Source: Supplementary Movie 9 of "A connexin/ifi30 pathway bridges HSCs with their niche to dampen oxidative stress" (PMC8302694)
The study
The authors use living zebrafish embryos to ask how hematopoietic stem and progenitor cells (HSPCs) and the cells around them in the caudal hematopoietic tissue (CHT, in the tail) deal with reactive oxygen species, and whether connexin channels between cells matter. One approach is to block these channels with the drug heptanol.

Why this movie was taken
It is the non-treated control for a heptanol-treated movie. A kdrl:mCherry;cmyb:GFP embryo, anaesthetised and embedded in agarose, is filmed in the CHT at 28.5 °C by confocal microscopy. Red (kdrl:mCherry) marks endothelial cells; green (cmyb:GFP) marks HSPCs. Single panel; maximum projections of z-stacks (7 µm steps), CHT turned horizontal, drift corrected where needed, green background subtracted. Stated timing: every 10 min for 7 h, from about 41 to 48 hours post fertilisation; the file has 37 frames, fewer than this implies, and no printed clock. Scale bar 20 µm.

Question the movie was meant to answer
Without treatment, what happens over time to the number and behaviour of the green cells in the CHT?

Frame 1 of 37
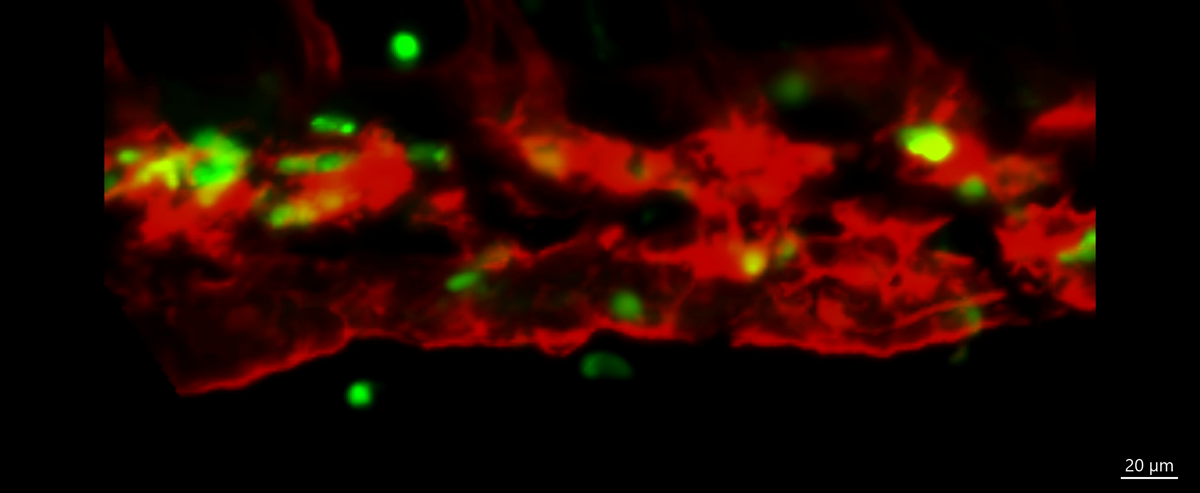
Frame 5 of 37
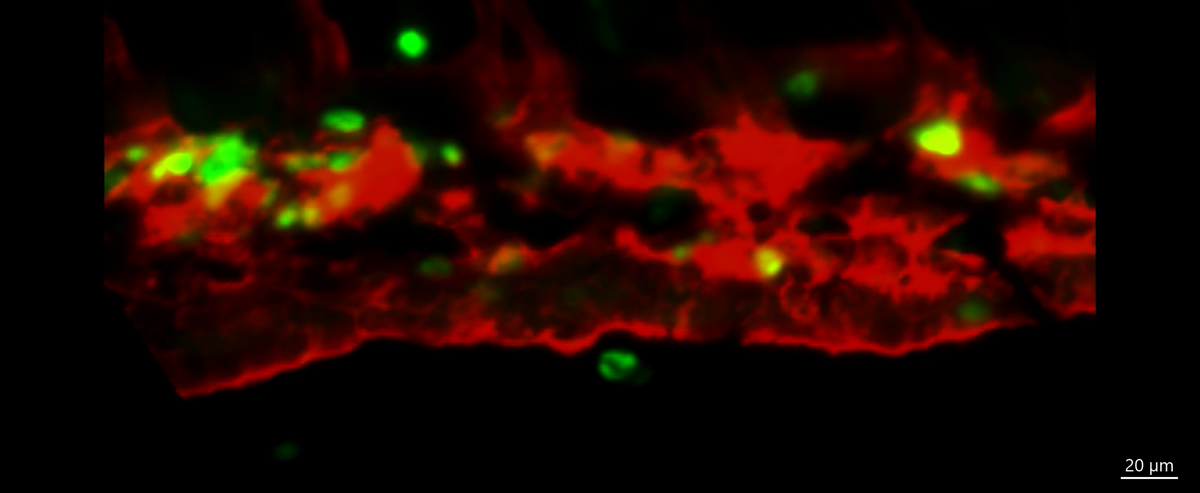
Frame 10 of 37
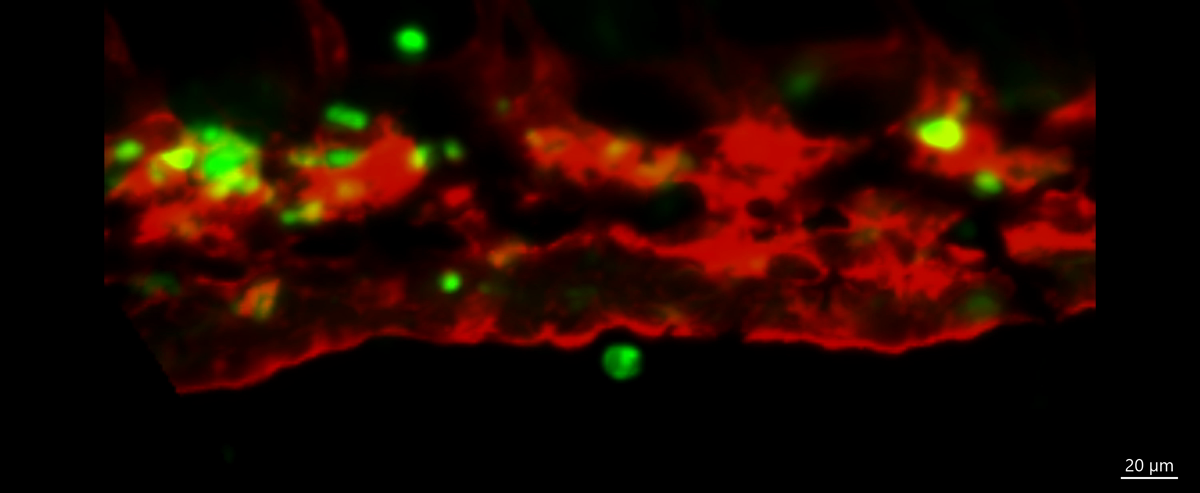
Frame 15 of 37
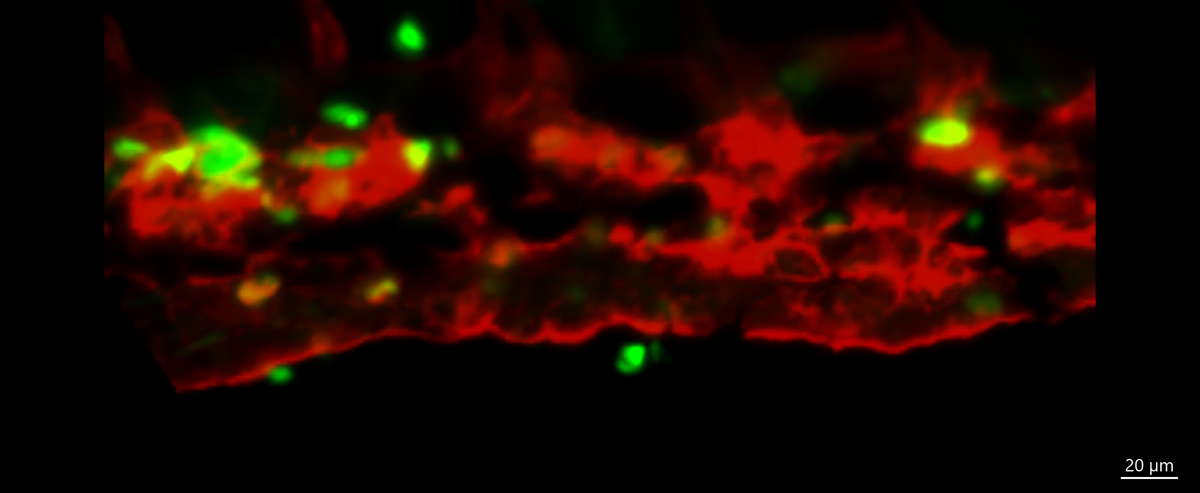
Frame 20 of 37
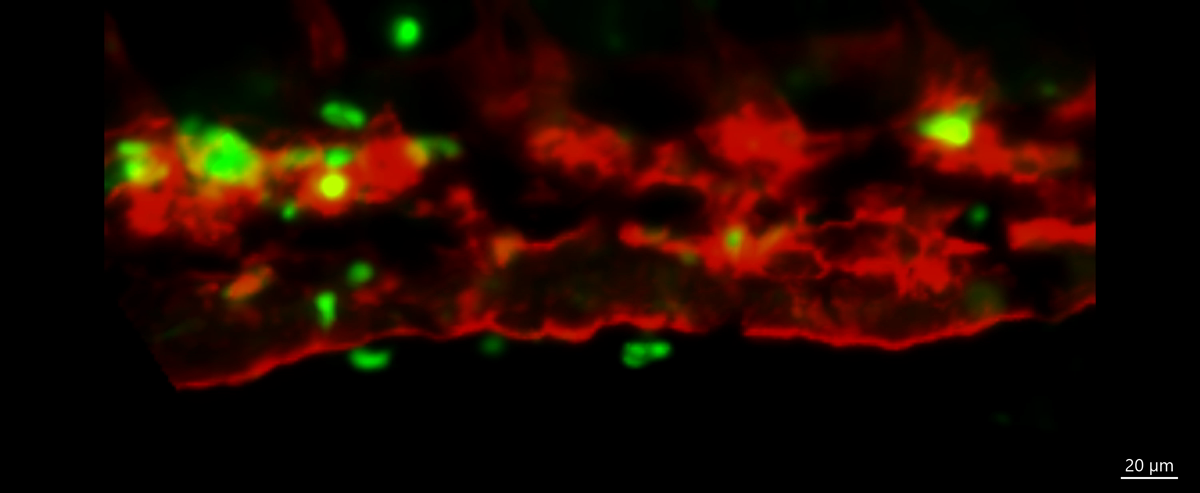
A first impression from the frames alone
One plexus junction is vacated and reoccupied by cmyb:GFP cells three times. Seen: a cell with both signals sits here in frames 1-7 and is gone at 8. Another occupies nearly the same spot, within about 10 µm, from about frame 19 to 32. The site is empty at 33, and a bright double-signal cell is there again at 37. Brief visitors are seen close by around frames 12-18. The earlier notes treat these as separate events. Inference: the junction may be a reusable lodging site defined by endothelial geometry, slow flow, adhesion molecules or an unlabelled stromal cell, so that the site persists while its occupants change. All occupants look double-labelled, which may simply reflect dense endothelium at that spot. One cell moving in and out of depth could also explain it.

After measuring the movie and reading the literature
Blood stem cells repeatedly visit one vessel junction
In the tail of one living zebrafish embryo, green-labelled blood progenitors occupy the area around one vessel junction three times in 37 frames, but random placement of the same cell tracks gives a site as busy in 7-16% of simulations, and the last return may be the same cell stepping aside and back.

What the evidence cannot show comes first: whether the occupants are different cells, and whether anything holds them at this junction, are untested. The one test that could be run, visits against chance, did not reach significance.

Between 41 and 48 hours, blood progenitors settle in the tail plexus of the zebrafish embryo. In this untreated movie a bright green cell sits at one junction in frames 1-7 and is gone at 8. The site is then dark, apart from brief neighbours, until 19. A cell is present in 19-32, and a bright cell is there again at 37. After registration the first two positions differ by about 8 µm, close to a cell diameter.

Two details need changing. The second occupant shifts by up to about 10 µm between frames, and 14 µm between 19 and 20, so it may not be one cell. The third is seen at the site in one frame only and may not be new. When the second vanishes at 33, a dim spot lies 14 µm to the left, brightens by 36 and reaches the junction at 37. That suggests the same cell returning, but the left position was also lit in 5 of the first 32 frames, 4 of them while the junction was occupied, so a newcomer fits too. The yellow colour says little, because red is on a display plateau.

Counting visits cut off by the movie's ends, the junction has three, the most of any lower-plexus site. Randomly placed tracks reach three in 48 of 300 simulations over all vessel and 22 of 300 over bright plexus. Requiring four frames per visit leaves two, which chance often gives. The test detects three full visits reliably but two rarely. A weak hotspot is therefore neither shown nor excluded.

Other movies show comparable turnover by eye, in 2 of 2 opened. An earlier version of the test found no excess in Movie 1 but an excess in Movie 10, beside a persistent cluster.

The source paper plots only cell number (Supplementary Figs 9f and 15d), and a referee judged the time-lapse resolution too poor to interpret. Endothelial pockets and retention in the plexus are known. Refilling of a vacated site would be the new part, and it is unproven.

My reading is ordinary arrival, crawling and departure, about 65% likely. Photoconversion of an occupant, single planes and occupancy maps pooled over several embryos would decide.

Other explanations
1. Same cell stepping aside or changing depth and returning (visits 2 and 3: about 45%; visits 1 and 2: about 10%; compatible with the main reading). For: a dim spot 14 µm left at frame 33, again at 35, bright at 36, back at 37. Against: that left position also lit up (50 or more) in 5 of the first 32 frames, including 4 of 21 while the junction was occupied, so such a spot is not rare; brightness falls to 27-28 and rises to over 230.
2. Reusable lodging site set by geometry, flow or a partner cell (about 20%). For: 3 visits, P 0.073 on bright plexus. Against: not significant, site chosen after looking, one embryo, no partner or flow label.
3. Registration or display artefact (about 3%): drift is small and smooth, and the node stays visible while empty.
4. Dense red makes occupants look yellow: likely for the double label, but does not explain the green intervals.

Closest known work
Nearest opened: PMC9391045 (passages read). Single HSPCs lodge in pockets of endothelial cells with a stromal cell in larval kidney marrow, a structure it says also occurs in the CHT (Tamplin et al. 2015, not opened). Same: structured perivascular lodging. Different: organ and stage; the passages read do not describe refilling. What would be left as new is refilling of one vacated site by different cells, and that is unproven here.
PMC9266955 (review, passages read): cites Li et al. 2018 (not opened) for VCAM-1+ macrophage-like cells on the inner venous plexus acting in HSPC retention through ITGA4. Same: local retention in the plexus. Different: no site occupancy in the passages read.
PMC4649139 (not opened; search abstract only): human HSCs defined by where they stop moving, in a xenotransplant.
PMC8302694 (source, passages and figures): counts only.

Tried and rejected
Occupancy and spell counts with random track relocation; the spell-count statistic failed its planted control (0 of 20) and is not used to argue absence in Movie 9. Replaced by sustained visits, then by a version that keeps visits cut off by the movie's ends; this raised the evidence for reuse from P 0.465-0.735 to P 0.073-0.16. The a check version has no planted control of its own. Red under each spot as a test of true double labelling: not testable on the plateau. Spot area as a depth cue at 33-35: undecided. Null places tracks evenly over vessel area and ignores real differences in flow. Literature searches found no match.

